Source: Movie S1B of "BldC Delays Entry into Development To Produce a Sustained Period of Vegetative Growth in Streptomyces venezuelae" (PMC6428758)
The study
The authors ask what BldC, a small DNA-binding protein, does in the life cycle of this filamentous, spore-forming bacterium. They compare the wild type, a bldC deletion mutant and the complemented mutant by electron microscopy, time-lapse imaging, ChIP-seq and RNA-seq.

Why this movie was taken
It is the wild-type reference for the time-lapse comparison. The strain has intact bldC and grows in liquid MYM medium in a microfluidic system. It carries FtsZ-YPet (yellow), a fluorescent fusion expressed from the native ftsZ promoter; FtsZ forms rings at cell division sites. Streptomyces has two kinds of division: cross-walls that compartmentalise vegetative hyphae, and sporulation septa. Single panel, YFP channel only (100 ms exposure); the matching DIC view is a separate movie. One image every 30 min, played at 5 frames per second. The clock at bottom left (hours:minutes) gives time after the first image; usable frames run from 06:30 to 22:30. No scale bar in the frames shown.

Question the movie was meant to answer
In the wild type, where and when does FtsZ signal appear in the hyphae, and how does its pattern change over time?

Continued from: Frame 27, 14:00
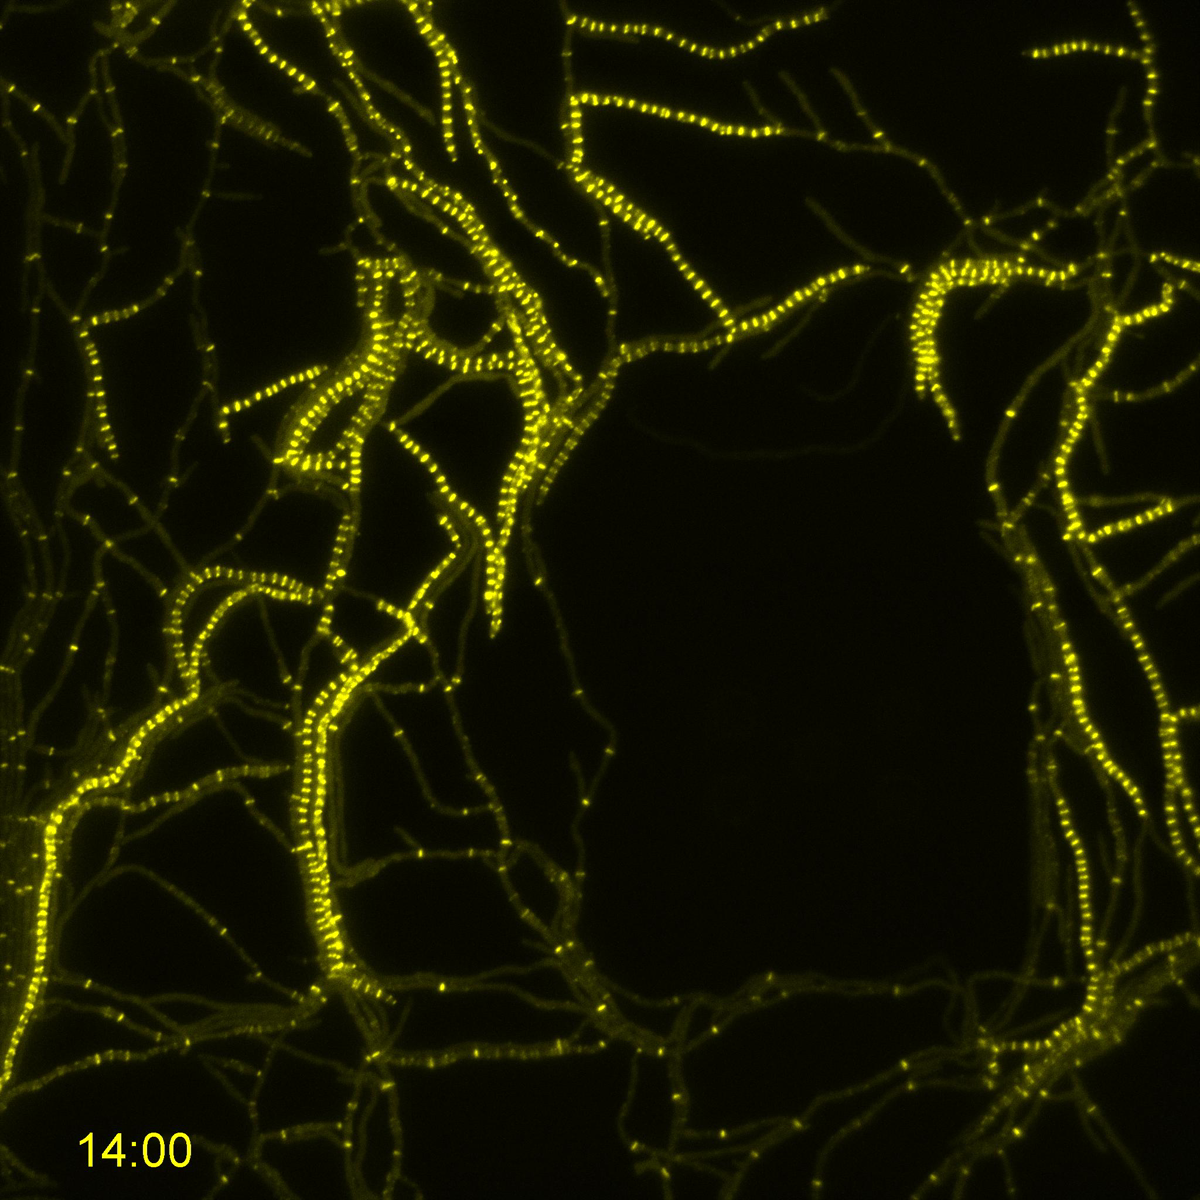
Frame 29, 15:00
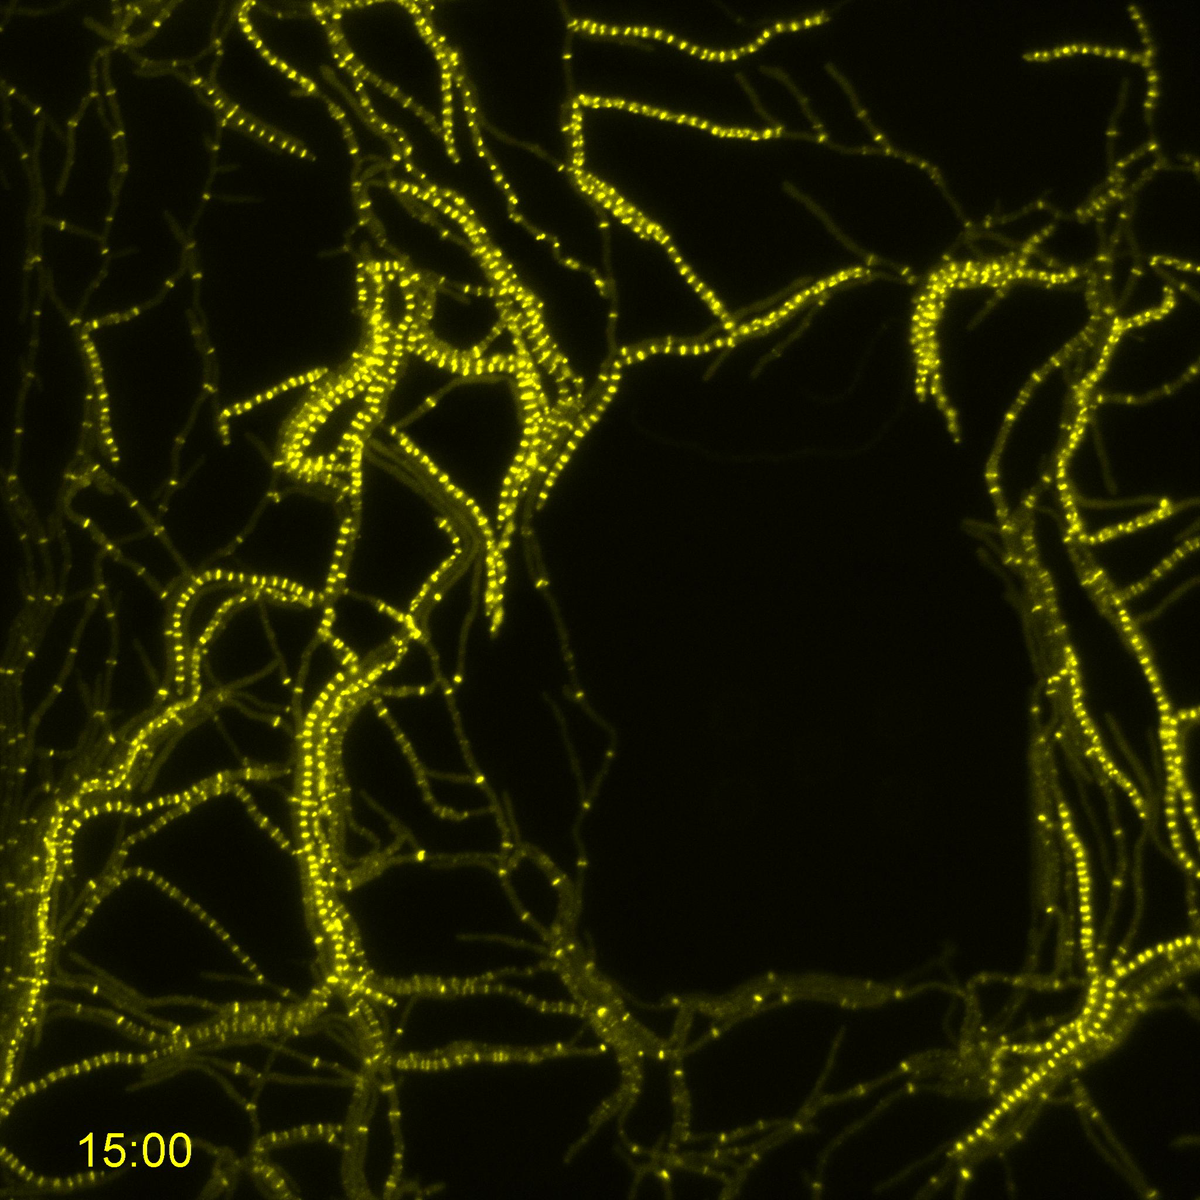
Recruitment continues outward into side branches and bundled hyphae, while some ladders formed earlier are breaking down. Below the left-hand ladders, a thin arched branch that held mostly diffuse FtsZ-YPet at 14:00 filled with faint, crowded bands by 14:30 and regular rings by 15:00. Its tip kept advancing through that hour at about the pace it had just before, and the newest end filled with bands last. Here FtsZ accumulation and ring assembly therefore began before polar growth stopped. In other *S. venezuelae* movies FtsZ fluorescence likewise rises some 40 minutes before the tip halts [PMC4852455]. The adjoining bundle is about half an hour behind, its many narrow bands still uneven, probably because polymers are still coalescing. Another bundle, near the lower right, already has a bright ladder.

Conversely, the bright left-edge ladder dimmed, and its bars became smaller, more point-like and less regular. Rings narrowing with the closing septa, then releasing FtsZ, would look like this, though disassembly without closure could too. Many other ladders persist, so loss, like assembly, is staggered.

Some thin branches still emerge and lengthen with diffuse FtsZ, so vegetative growth hasn't ended.

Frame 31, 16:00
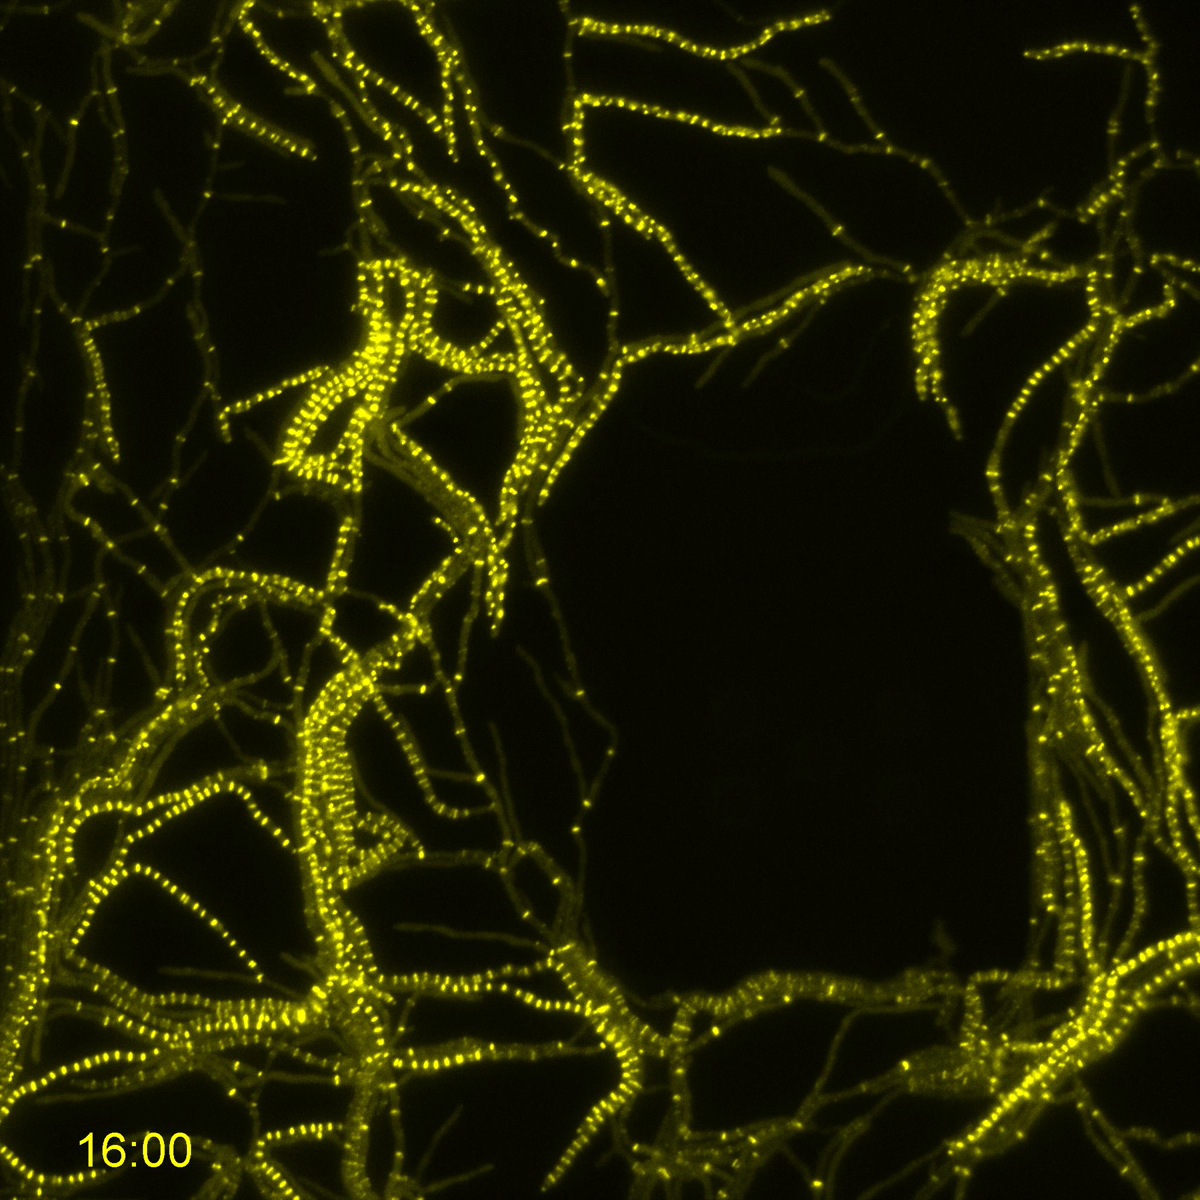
Sporulation division has reached the bundled hyphae that lagged behind, while older ladders beside them are losing FtsZ. In the thin arched branch, the faint rings of 15:00 are now compact and bright, the stretches between them are darker, and the tip, which was still advancing until about 15:00, has stopped. This supports FtsZ gathering into existing sites, with growth arrest arriving as the ladder matures, so ring maturation continues for about an hour after the ladder pattern first appears. The adjoining bundle resolved its uneven bands into several parallel ladders, and the bundle at the lower corner of the open area went from mostly diffuse protein to crowded bands by 15:30 and strong rings by 16:00.

In the thick central bundle, the older ladder weakened as newer filaments beside it filled with bands. Dimming and brightening so close together argue against bleaching and fit filament-by-filament progression, though overlap and focus complicate individual rings. FtsZ is probably leaving late-stage septa.

Meanwhile, slender branches beside the open area lengthened with diffuse FtsZ, so polar growth persists where ladders are absent.

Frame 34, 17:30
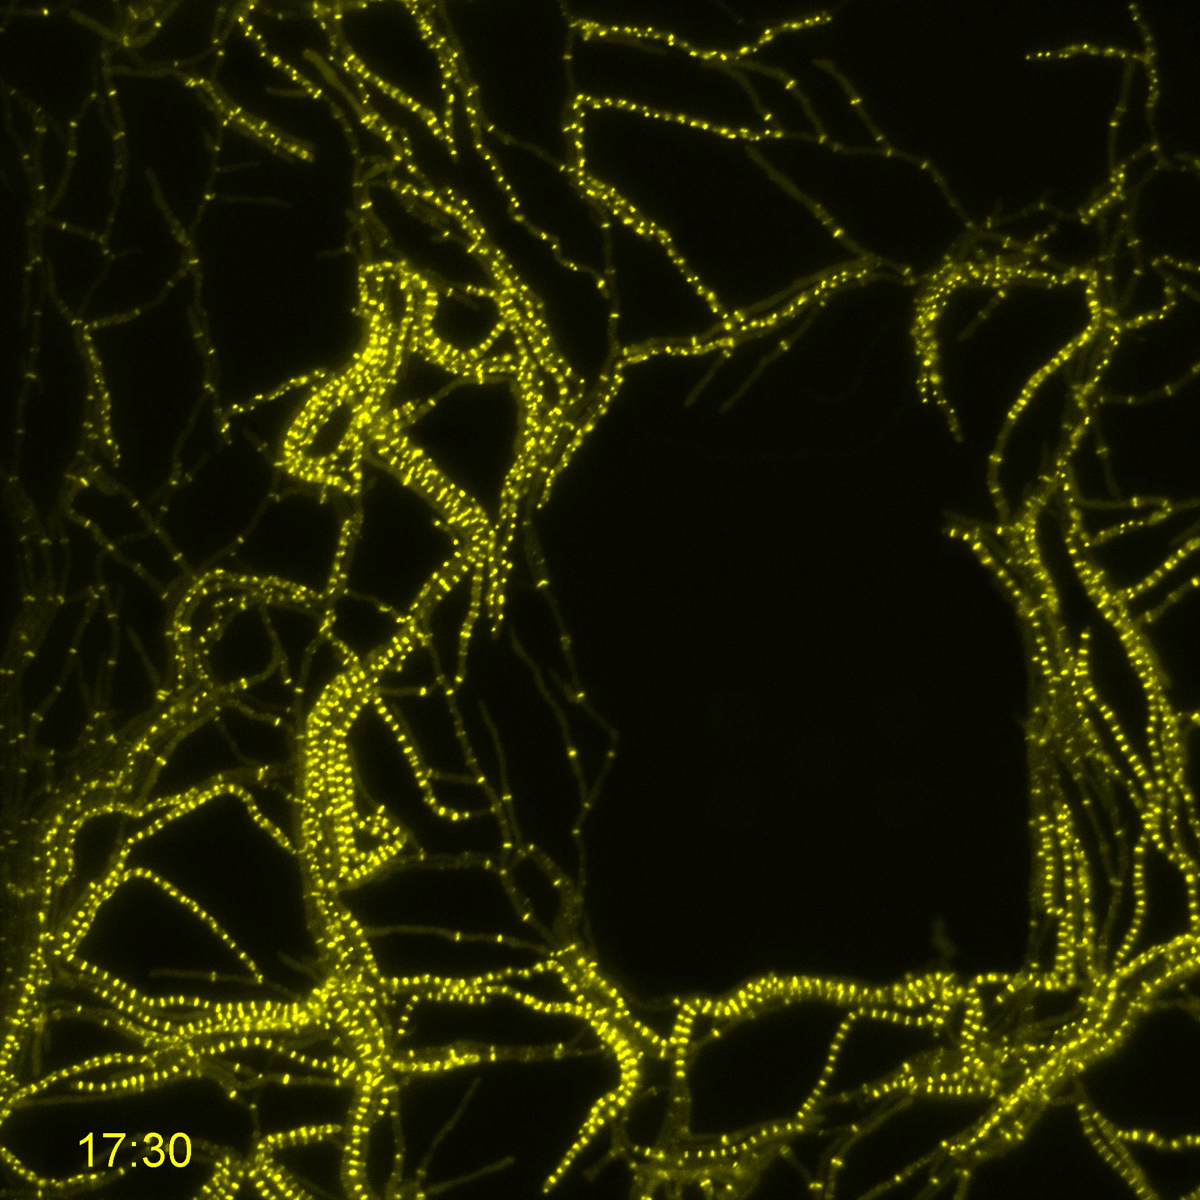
The late recruits along the lower and right edges of the open area have now entered sporulation division, while the ladder beside them is losing FtsZ. In the lower-edge bundle, faint, crowded FtsZ-YPet bands sharpened by 16:30 and became a bright ladder by 17:00. The thin branch beneath it went from diffuse protein to faint bands at 16:30 and strong, regular rings by 17:30, so even narrow hyphae run the same program in about 90 minutes. In the right-hand bundle, previously diffuse filaments formed ladders reaching almost to their tips, which barely advanced.

Over the same period the thick neighbouring ladder, already bright at 15:00, shrank to smaller, weaker bars, so strong rings there last roughly two hours. This fits constriction followed by FtsZ release, though closure still can't be seen.

A few slender branches keep lengthening slowly with diffuse FtsZ or solitary bands, so uncommitted compartments remain but are becoming a minority around the open area.

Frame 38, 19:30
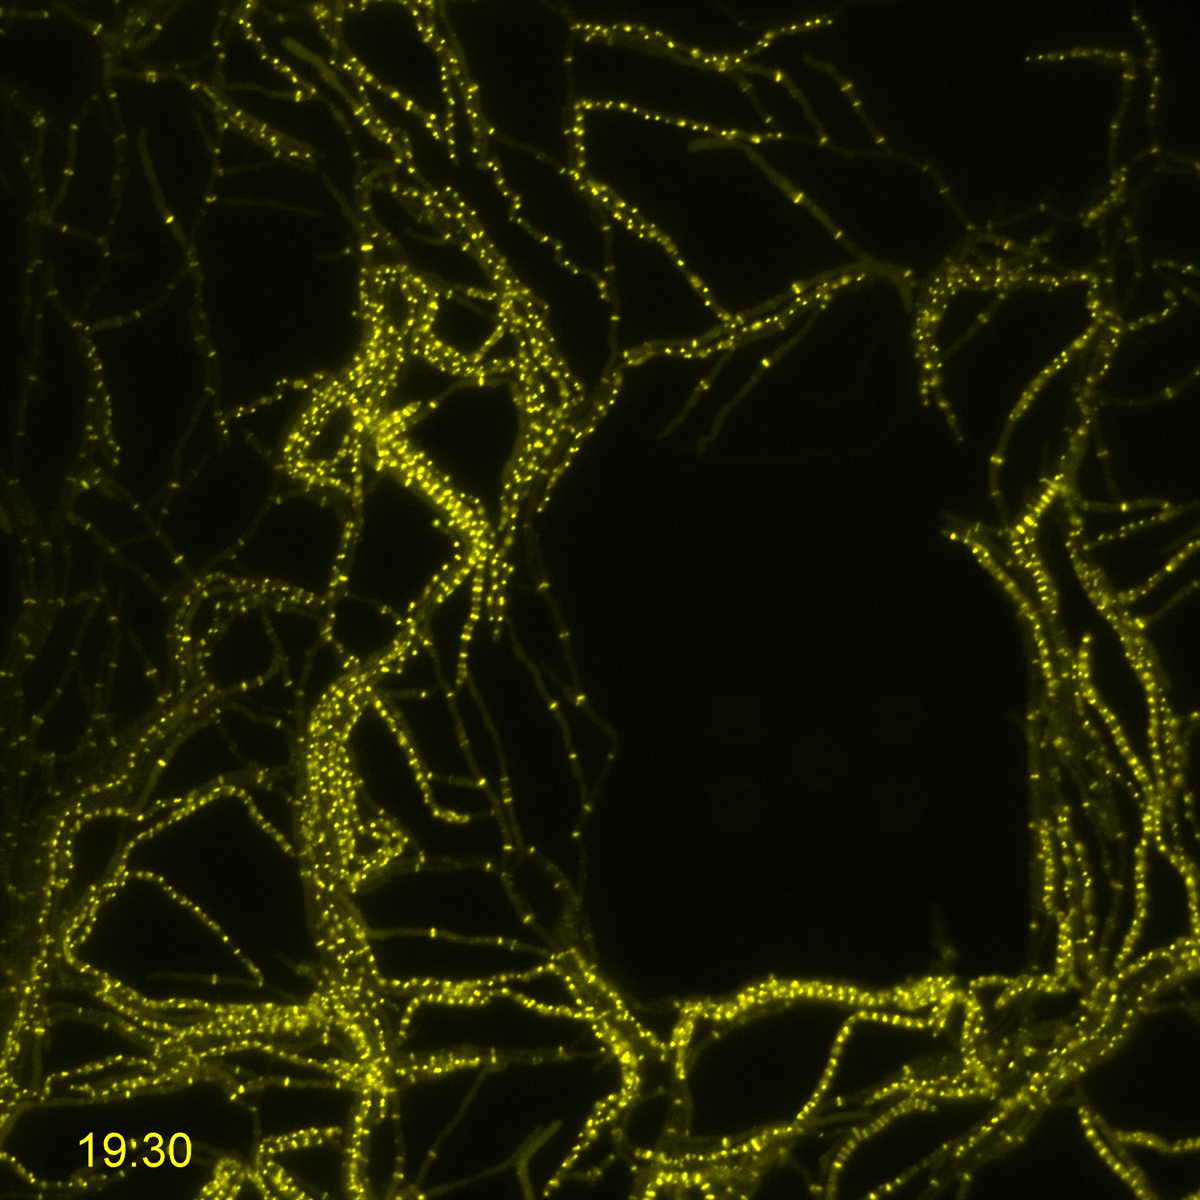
Septum completion now probably outpaces new ladder formation across much of the mycelium. In the thick central bundle, FtsZ-YPet bars that spanned each filament at 17:30 were shorter and uneven by 18:30, and by 19:30 had become small points. Many points still follow the old ladder rows. That is what a ring narrowing with its ingrowing septum would give, and it fits less well with whole rings simply dissolving. The signal between the points fell too, by about the same quarter as the bundle's total, so FtsZ released from the rings isn't building up in the cytoplasm; it is probably being degraded, with some bleaching possible. Closure can't be seen in this channel, but in the matching DIC movie the older filaments of this bundle are already pinched into chains, and some that were smooth at 16:00 are becoming indented.

The order roughly follows age. The thin arched branch, strong by 16:00, is now a row of small dots, while the later lower-edge ladder stays bright. At a junction on the right of the open area, bands strengthened between 18:30 and 19:30, so a little recruitment continues.

Laddered tips remain in place, but slender branches beneath the upper hyphae lengthened into the open area with mostly diffuse FtsZ and a few solitary bands. These compartments remain vegetative.

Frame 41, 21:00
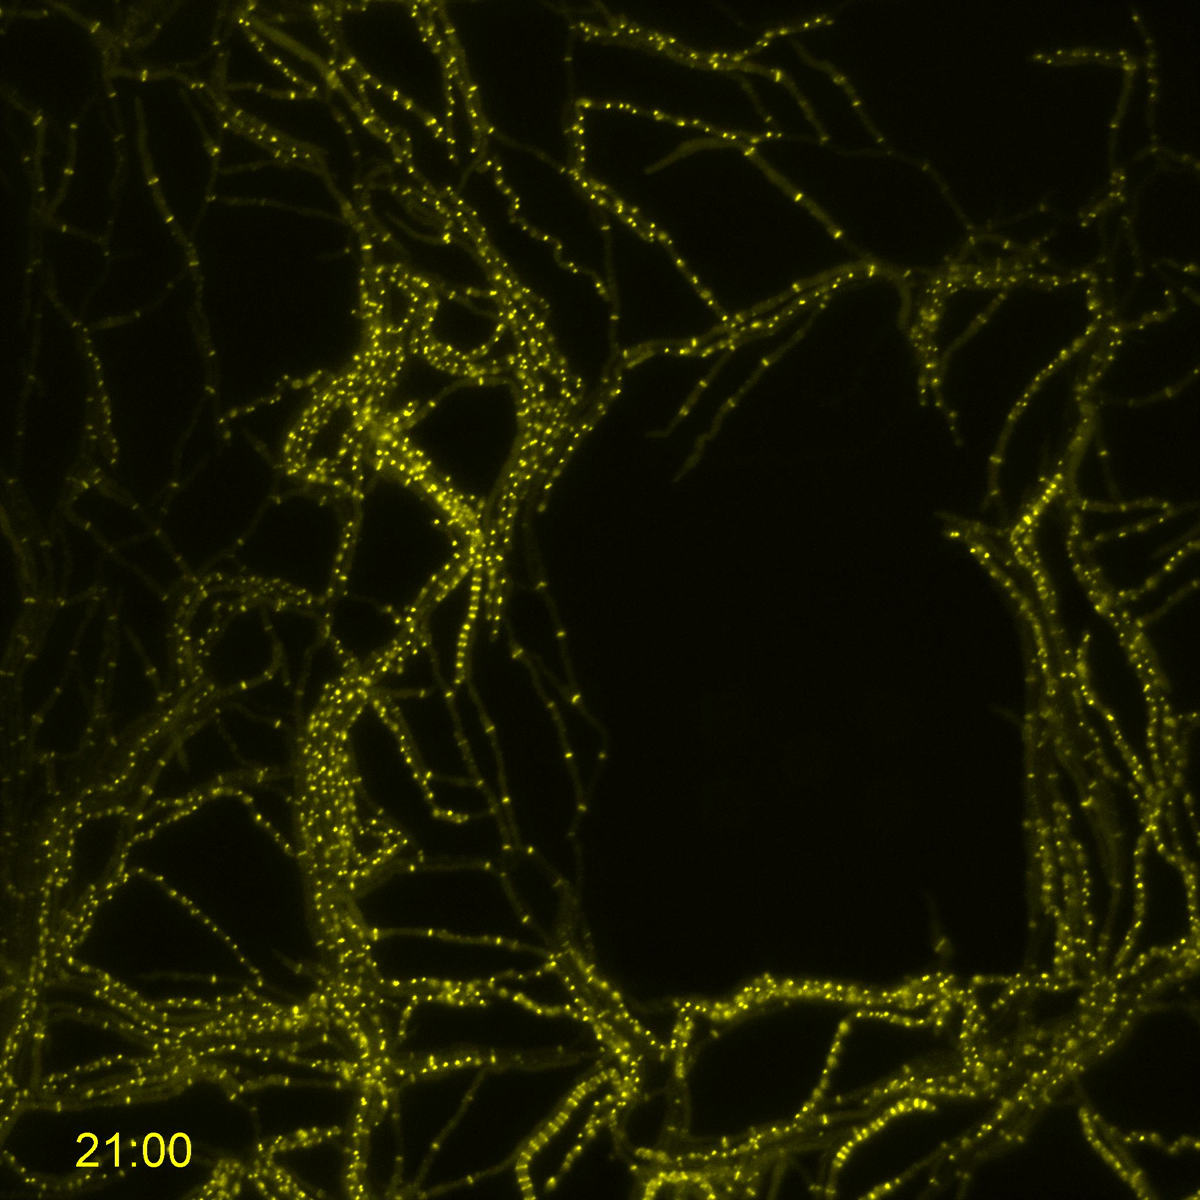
The mycelium is now mostly finishing sporulation division, but a few late compartments are only starting it. In the thick central bundle, FtsZ-YPet points became smaller, dimmer and more separate, yet many rows survive 90 minutes after first looking point-like. The thin arched branch also keeps its dots. The last FtsZ is therefore lost slowly, perhaps because a remnant stays at nearly closed septa, though closure still can't be seen in this channel. The lower-edge ladder, bright at 19:30, is now breaking into dots too, following the older ladders.

Against this decline, a broad, mostly diffuse hypha below that bundle and to its right, whose tip was still extending until about 20:30, formed a bright ladder, and another ladder strengthened farther along. Such local gains argue against bleaching as the main cause of dimming.

The slender branches under the upper hyphae, still vegetative at 19:30, each added about one band behind the tip. The longer one kept extending at the slow pace it had over the previous two hours, while its partner slowed to about half. Solitary bands behind an advancing tip are the vegetative pattern, so nothing yet shows these two entering the switch.

